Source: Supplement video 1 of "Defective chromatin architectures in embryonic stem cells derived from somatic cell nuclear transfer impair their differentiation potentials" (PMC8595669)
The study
The authors derive mouse embryonic stem cell lines from fertilized blastocysts (fESCs, lines F35 and F40) and from cloned blastocysts made by injecting cumulus cell nuclei into enucleated oocytes (ntESCs, lines NT5 and NT6). They compare chromatin accessibility, 3D genome organization and differentiation between the two kinds of line.

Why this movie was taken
Cells were induced to differentiate as embryoid bodies (EBs), and EBs of each line were filmed on day 10. This one is from F35, an unmodified female fESC line that serves as a fertilized-embryo reference. It is a single panel of transmitted light with no fluorescent marker described; the large dark object is the EB, which extends past the bottom edge. The bar at lower right is labelled "100 像素" (100 pixels), so no scale in micrometres is given. The frame interval and duration are not stated, and no clock is printed. There are 266 frames, about 213 of them distinct, so some are repeats.

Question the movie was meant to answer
Does a day 10 EB from this line show spontaneous contractions or not, and if so, where and how regularly?

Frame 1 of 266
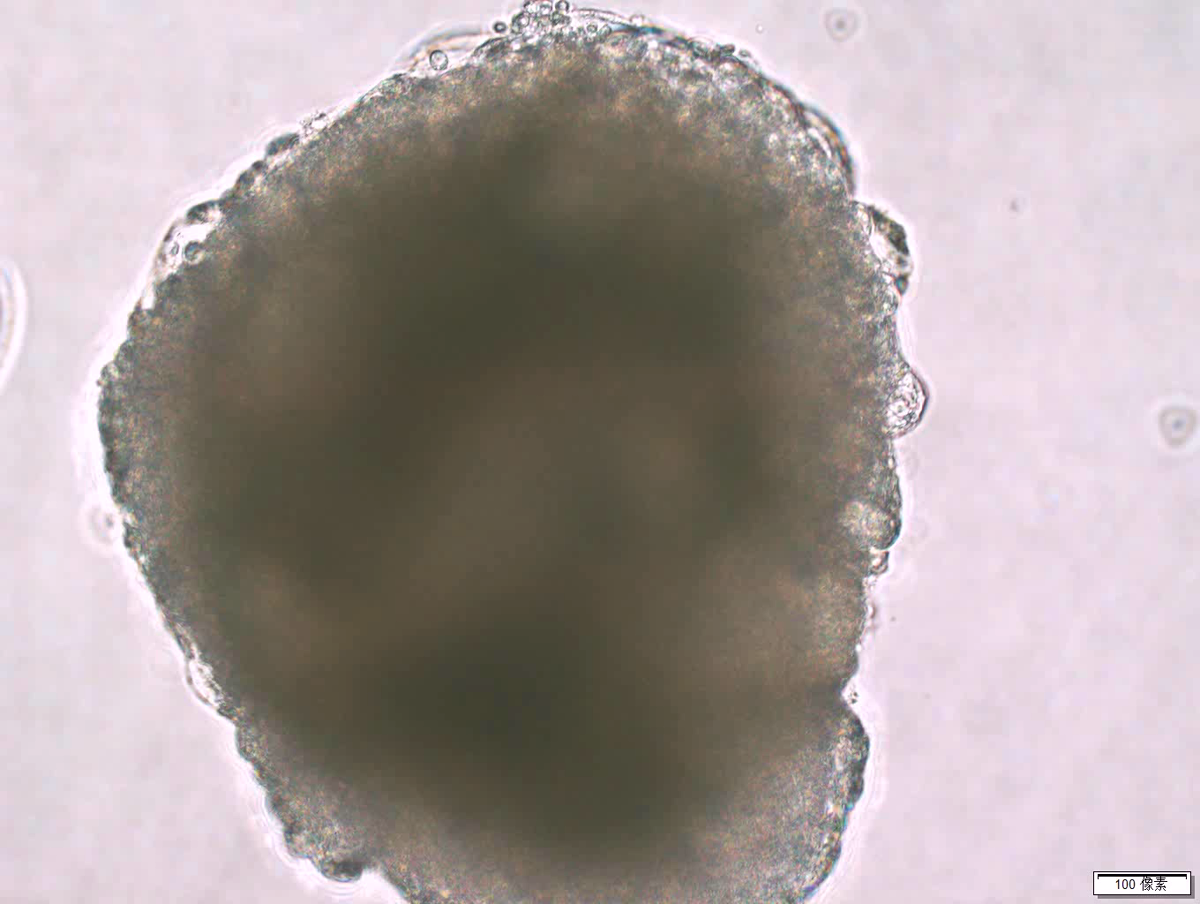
The embryoid body is a ball of embryonic stem cell descendants that, after ten days of differentiation, should hold a mixture of tissues. In mouse EBs generally, an endoderm-like epithelium forms on the outside while inner cells become ectoderm and mesoderm derivatives, and some mesoderm becomes cardiomyocytes, often beating by about this stage. Immature cardiomyocytes fire on their own, through pacemaker currents and calcium released from internal stores. Each calcium rise drives actin-myosin shortening, and gap junctions spread the excitation so that a patch contracts together and tugs on its non-muscle neighbours. The movie tests whether this fertilized-embryo line has built such a working patch.

Here the aggregate is large and cohesive, with a core so thick that it blocks most of the light; its paler interior areas may be thinner tissue or fluid-filled cavities. The thinner rim resolves into packed cells with a lobed border, and clear blister-like swellings along one flank are probably small epithelial vesicles. A few rounded cells cling to the top, perhaps shed or dying. No cells spread onto the bare surroundings, so the EB seems unattached or barely attached. Cardiomyocytes cannot be identified by appearance here, and a single frame cannot tell rest from contraction; only repeated, reversible displacement of the tissue will.

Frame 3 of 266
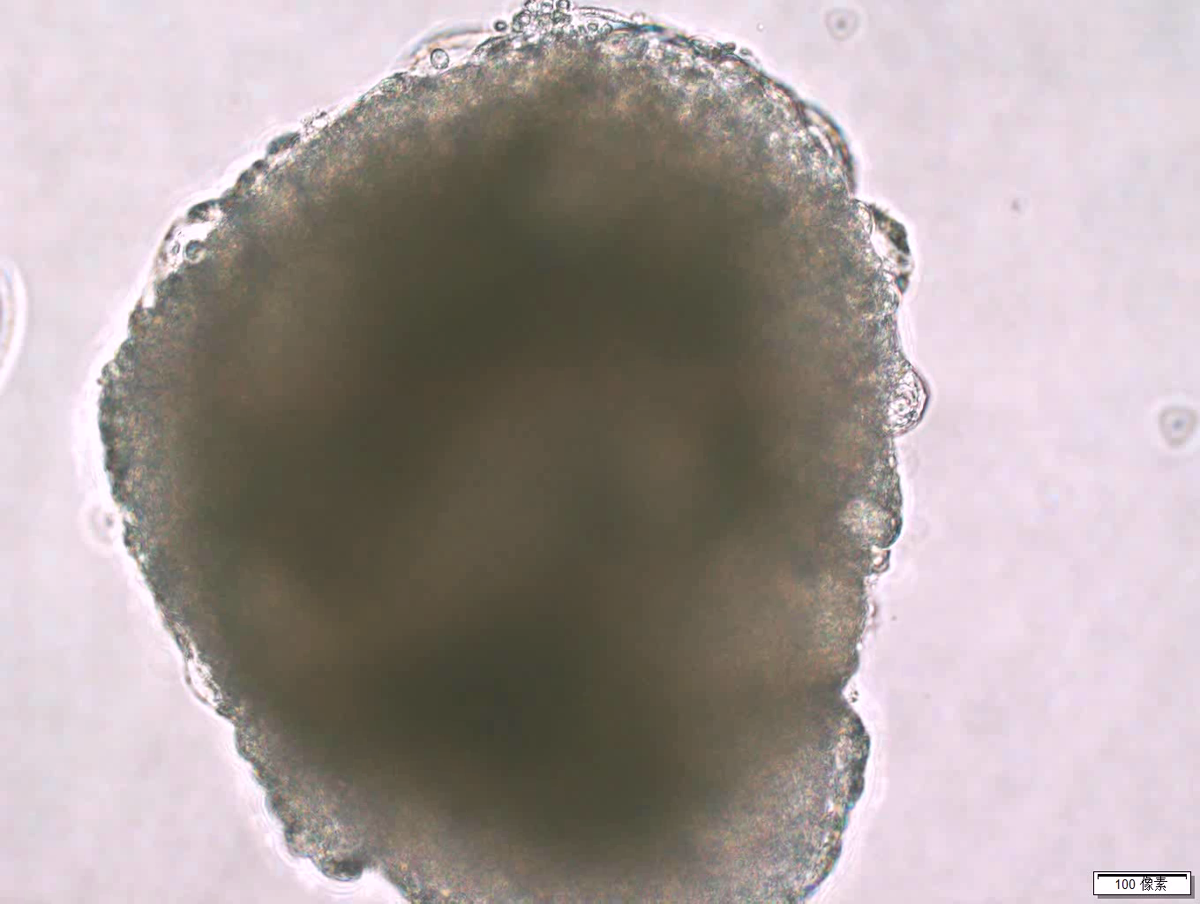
The embryoid body is already moving, and the movement looks like elastic recoil. The vesicle-bearing flank, the rim above it and the rounded cells on top all shift slightly outward together, while the lower part of the opposite flank shifts outward the other way. Because the two sides move apart, the aggregate is widening a little, which stage drift of a rigid object would not do.

The likeliest reading is that filming began as a contraction was ending. As calcium is pumped back out of the cytosol, actin-myosin lets go, and the surrounding non-muscle tissue, stretched or compressed by the pull, springs back through its cell-cell adhesions and matrix. The shift is only about two thousandths of the aggregate's width, and the vesicles keep their shape while being carried along.

This is one phase of movement, so it does not yet prove a beat. A contraction would have to draw the tissue inward again and then repeat.

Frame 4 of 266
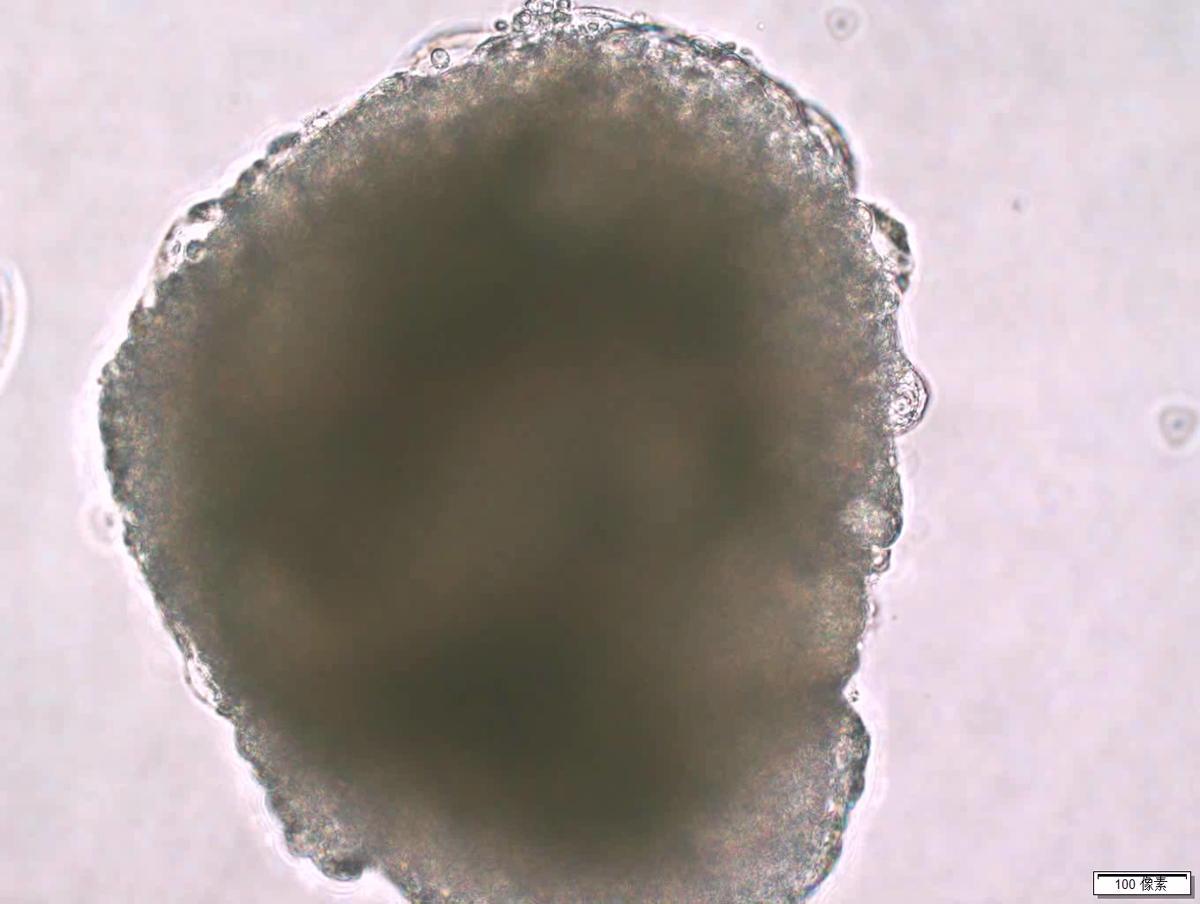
The embryoid body continues to relax over this single step, but more slowly. The vesicle-bearing flank and the rounded cells on top ease outward by less than half as much as in the step before, and the lower part of the opposite flank has already come to rest. The deep core differs only by faint shading, which thick tissue and compression could both produce.

A fast recoil that slows as it nears its end is what a soft, viscous tissue does when released from a pull, and drift would not be expected to slow in this way. The two flanks also settle at slightly different times, so the aggregate is deforming and not simply being carried. If cardiomyocytes are responsible, their calcium should now be near its resting level and the tissue close to its unloaded shape. A new inward pull from this position would be the test.

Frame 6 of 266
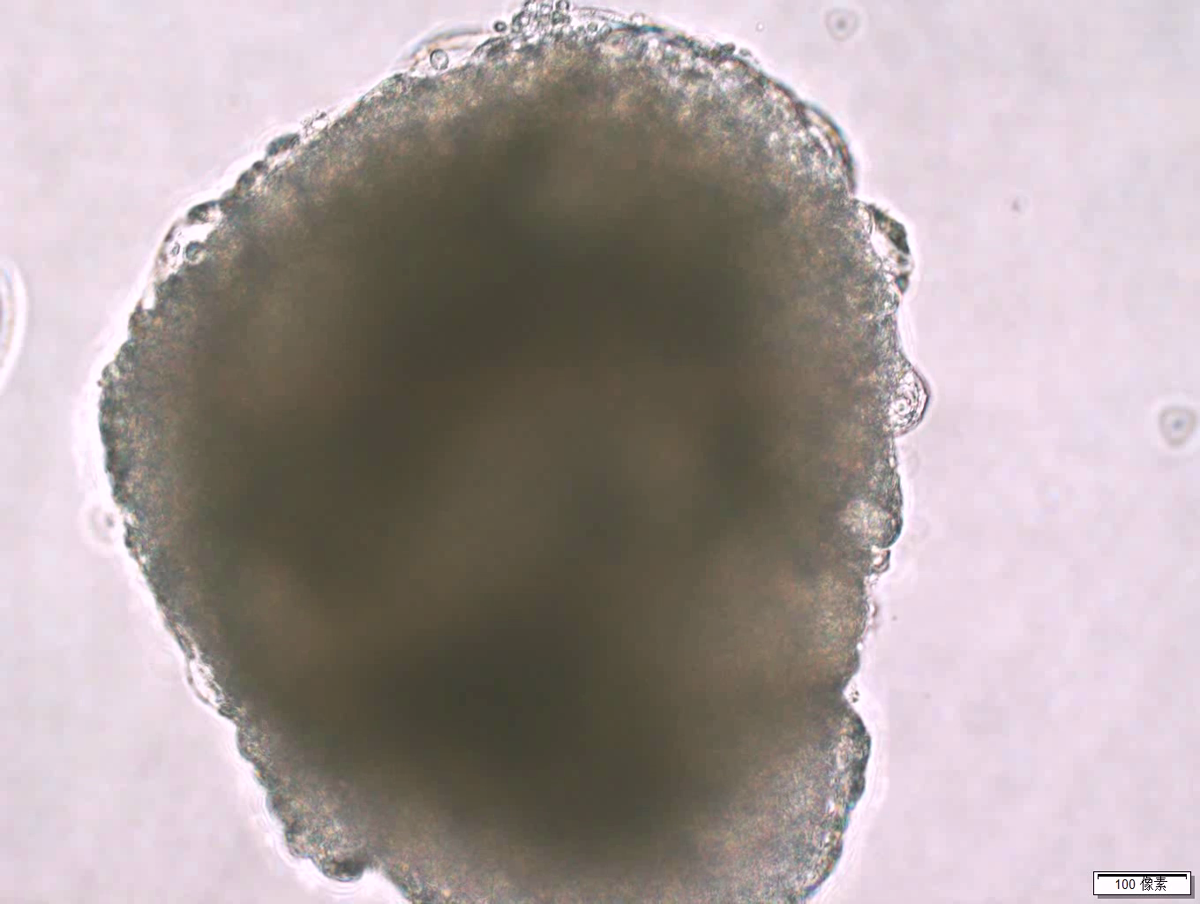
The embryoid body now starts to contract. After one more small outward step it reverses, and by this frame the rim is being drawn inward. The pull is clearest on the lower part of the flank opposite the vesicles, roughly level with the notch, which has already covered about half of its inward path. The vesicle-bearing flank has only begun to follow, and the rounded cells on top are carried with the tissue beneath them.

This is the first reversal, and it is quicker than the recoil that came before it, as expected when a calcium rise switches on actin-myosin shortening in coupled cardiomyocytes. The earlier and stronger response of the opposite lower flank suggests that the contracting patch lies nearer to that side and tugs the rest of the aggregate through passive tissue. The muscle itself cannot be seen in this thick aggregate, so its position is a guess from how the surface moves.

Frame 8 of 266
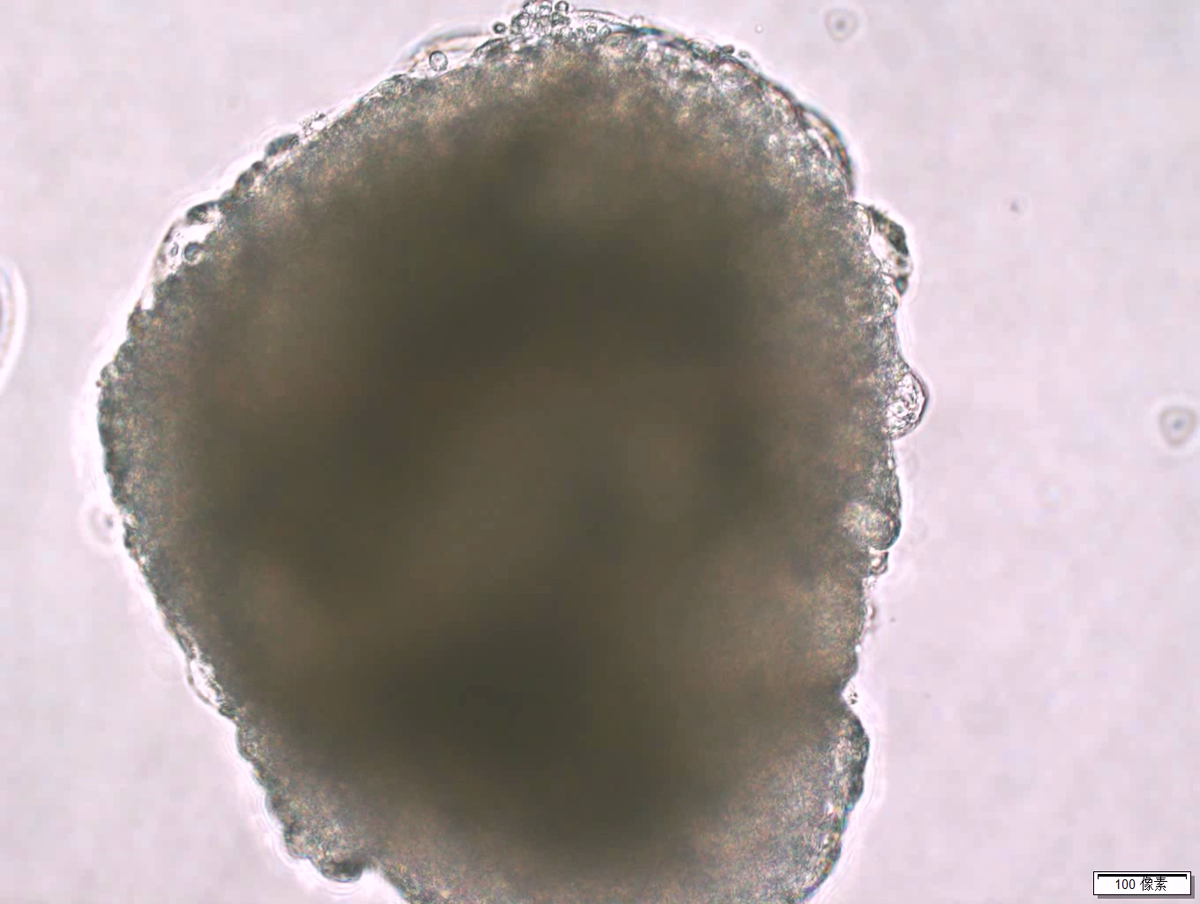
The embryoid body has completed its first clear inward stroke and is relaxing again. The frame just before this one catches the peak: the top of the aggregate and the vesicle-bearing flank are pulled toward the lower part, and the lower opposite flank is drawn in toward the core. By this frame each has already recoiled part of the way. Shortening took about two frames. At its largest the shift is only about 0.7% of the aggregate's width, which is why it is hard to see by eye.

Much of the tissue is carried the same way, as if the aggregate were rocked, but the lower opposite flank moves inward against that pattern, so a local patch is deforming the tissue. Loose specks close to the aggregate sway by a smaller amount, while a more distant one stays still. The moving tissue is therefore probably stirring the fluid, and the stage is not shaking. Spontaneously firing cardiomyocytes are the likely motor. The vesicles keep their shapes, so they ride on the moving tissue without being crushed.

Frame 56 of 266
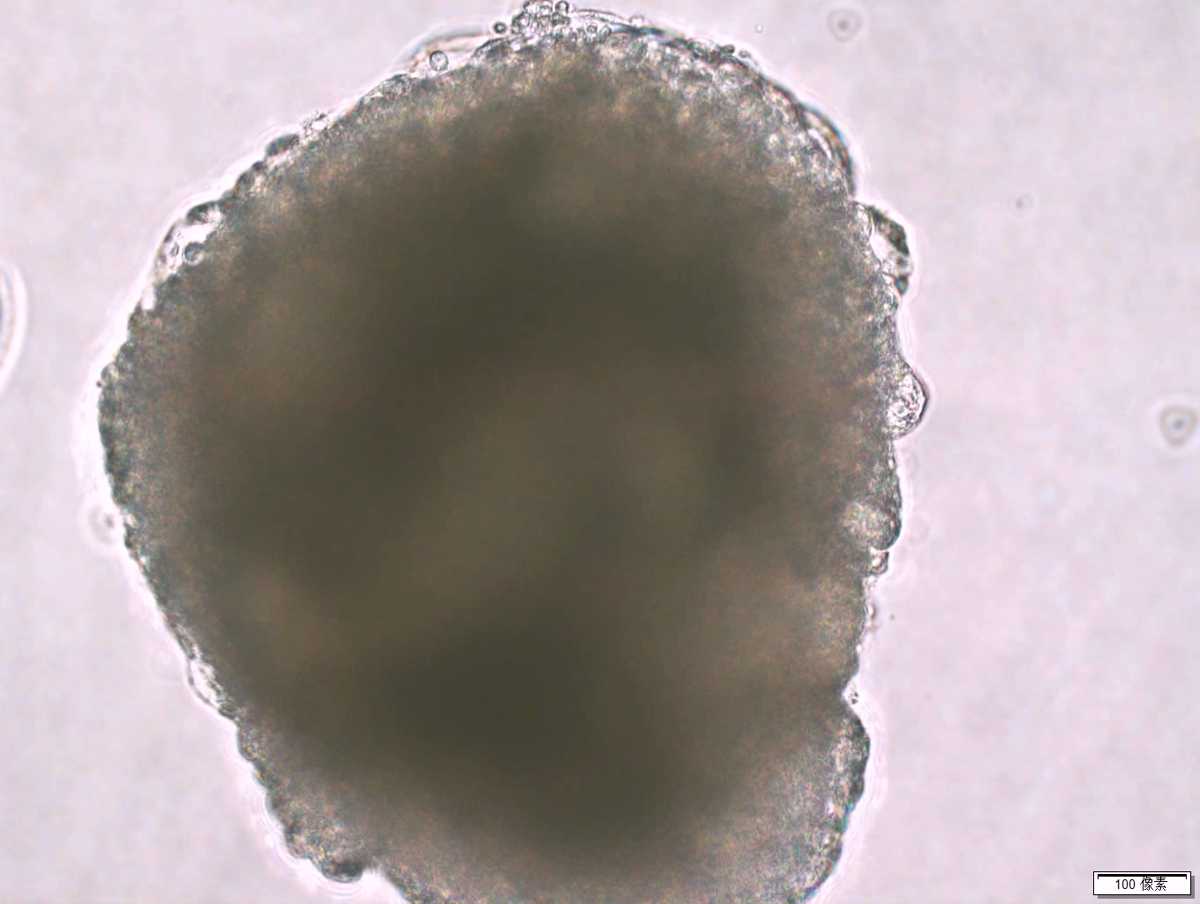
The embryoid body beats throughout this longer stretch, completing about seven further contractions at intervals of roughly seven frames. Each has the same form: the rim is pulled inward within about two frames, then recoils over three or four. This frame falls early in a relaxation. Because the stroke is small and short, frames spaced widely apart can catch any phase of it and make the tissue look still.

The rhythm implies that some cells depolarise on their own and that their calcium rises reach the whole patch, probably through gap junctions, since each site on the rim makes one stroke per cycle. In mouse stem-cell-derived cardiomyocytes, calcium released from internal stores and sodium-calcium exchange contribute to this automaticity (PMC8091699).

The tissue is not being remodelled by the beating. The vesicles keep their size, the notch is no deeper, and the rounded cells on top stay attached, so every stroke is elastically reversed.

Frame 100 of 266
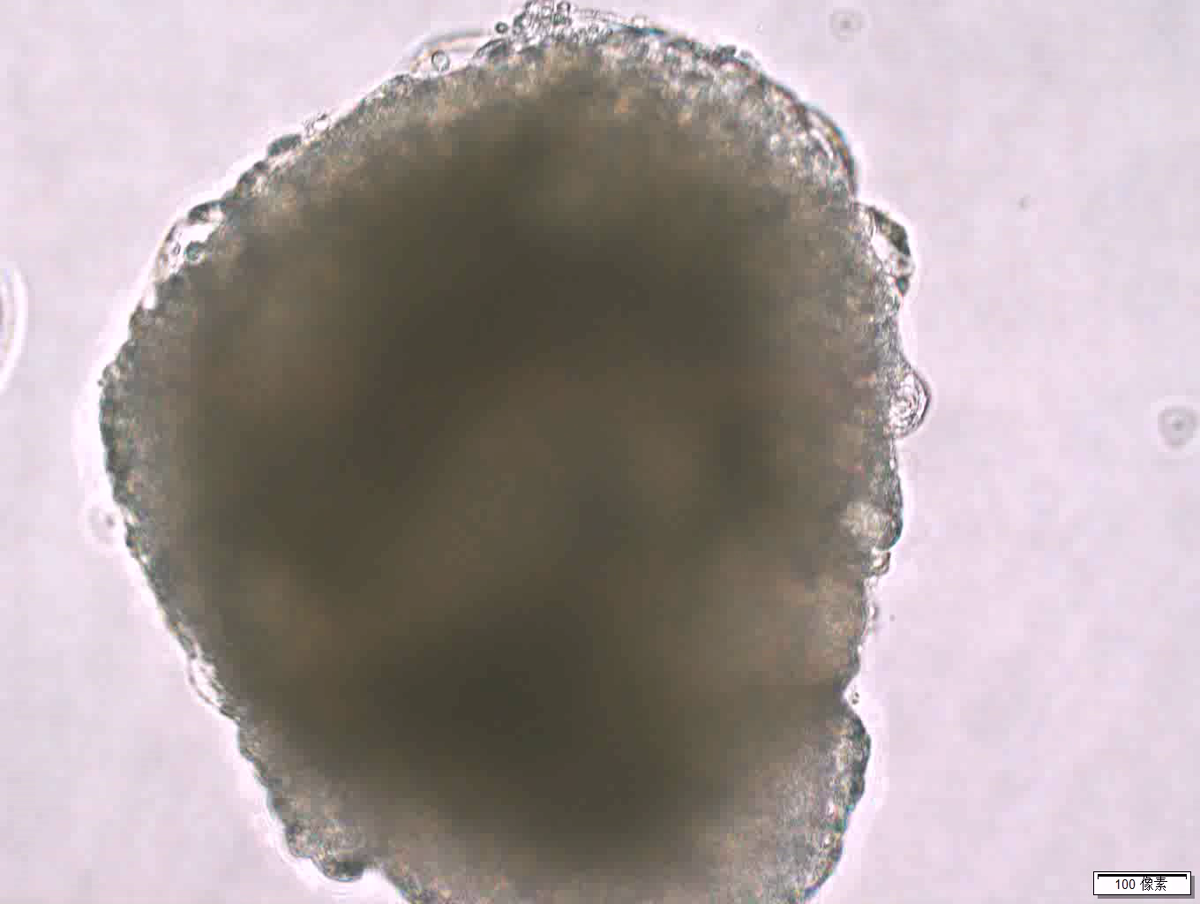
The embryoid body keeps beating at the same pace, with six more contractions since frame 56, and this frame catches the rim on its way inward in the next one. The stroke has the same size at the vesicle-bearing flank and at the lower opposite flank as before, so the patch is neither tiring nor recruiting noticeably more tissue.

Sustained beats of equal size suggest that each calcium rise is restored before the next one fires, and that the same cells take part each time. The order is also preserved. The lower opposite flank starts inward slightly before the vesicle-bearing flank, by about a quarter of a frame. That fits a patch nearer to that side, although a passive mechanical delay through soft tissue would look similar to electrical spread.

Changes in core shading come partly with coarse image compression and should not be read as contraction; the displaced rim cells are the evidence. The vesicles and clinging cells persist, so the outer epithelium withstands the repeated pull.

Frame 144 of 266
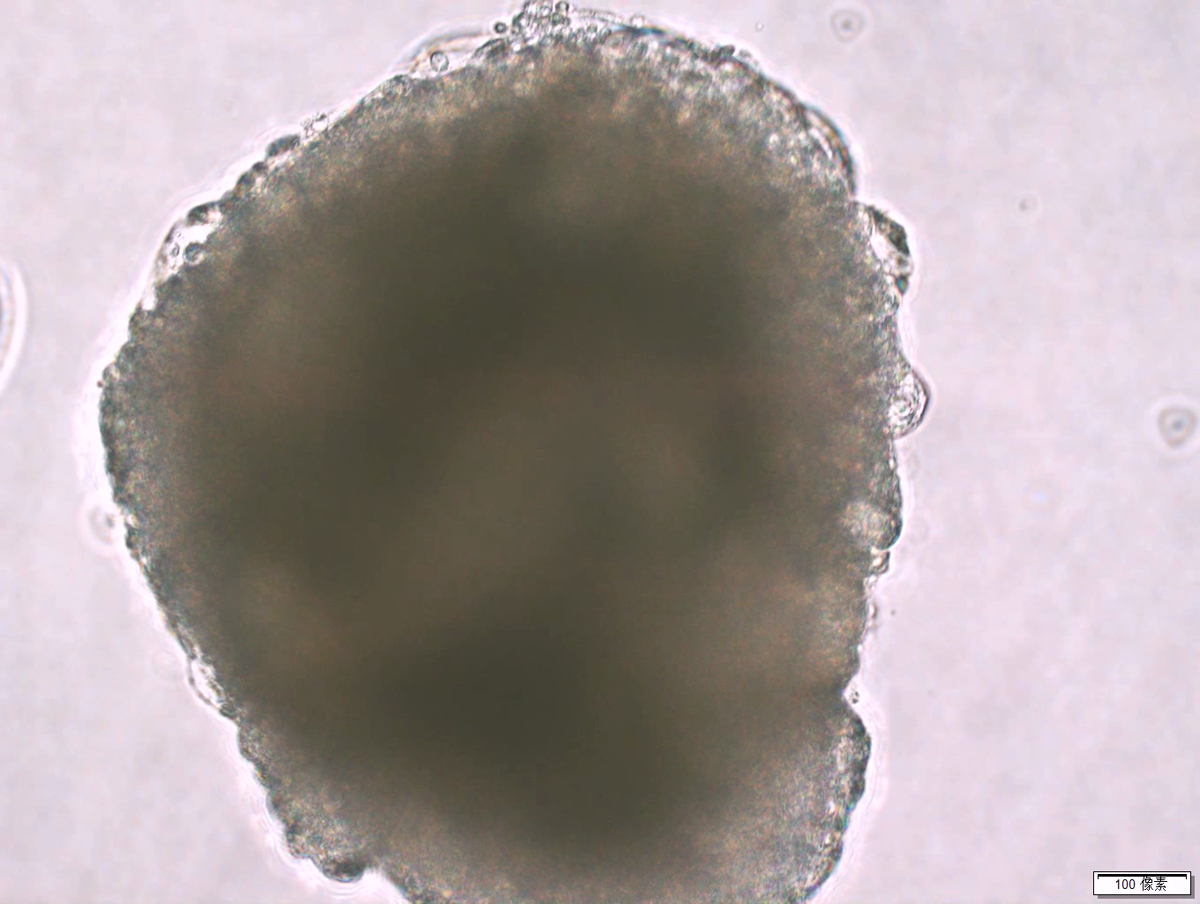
The embryoid body makes six more contractions since frame 100, still about seven frames apart, and at this frame it is beginning another. The lower part of the opposite flank is again well into its inward stroke while the vesicle-bearing flank lags slightly behind. One contraction in this stretch appears weaker, but repeated frames follow it, so its peak was probably missed and it need not have been a feeble beat.

The steady interval suggests that one pacemaker region sets the pace for the whole patch. Competing pacemakers would be expected to give missed or doubled beats, and none is evident. Grain sharpens across the whole aggregate at times through compression, but the rim displacement returns on schedule regardless.

The vesicles still hold their size when compared at the same phase of the beat. Their walls are probably intact, with fluid neither filling nor leaving them appreciably despite being shaken at every stroke.

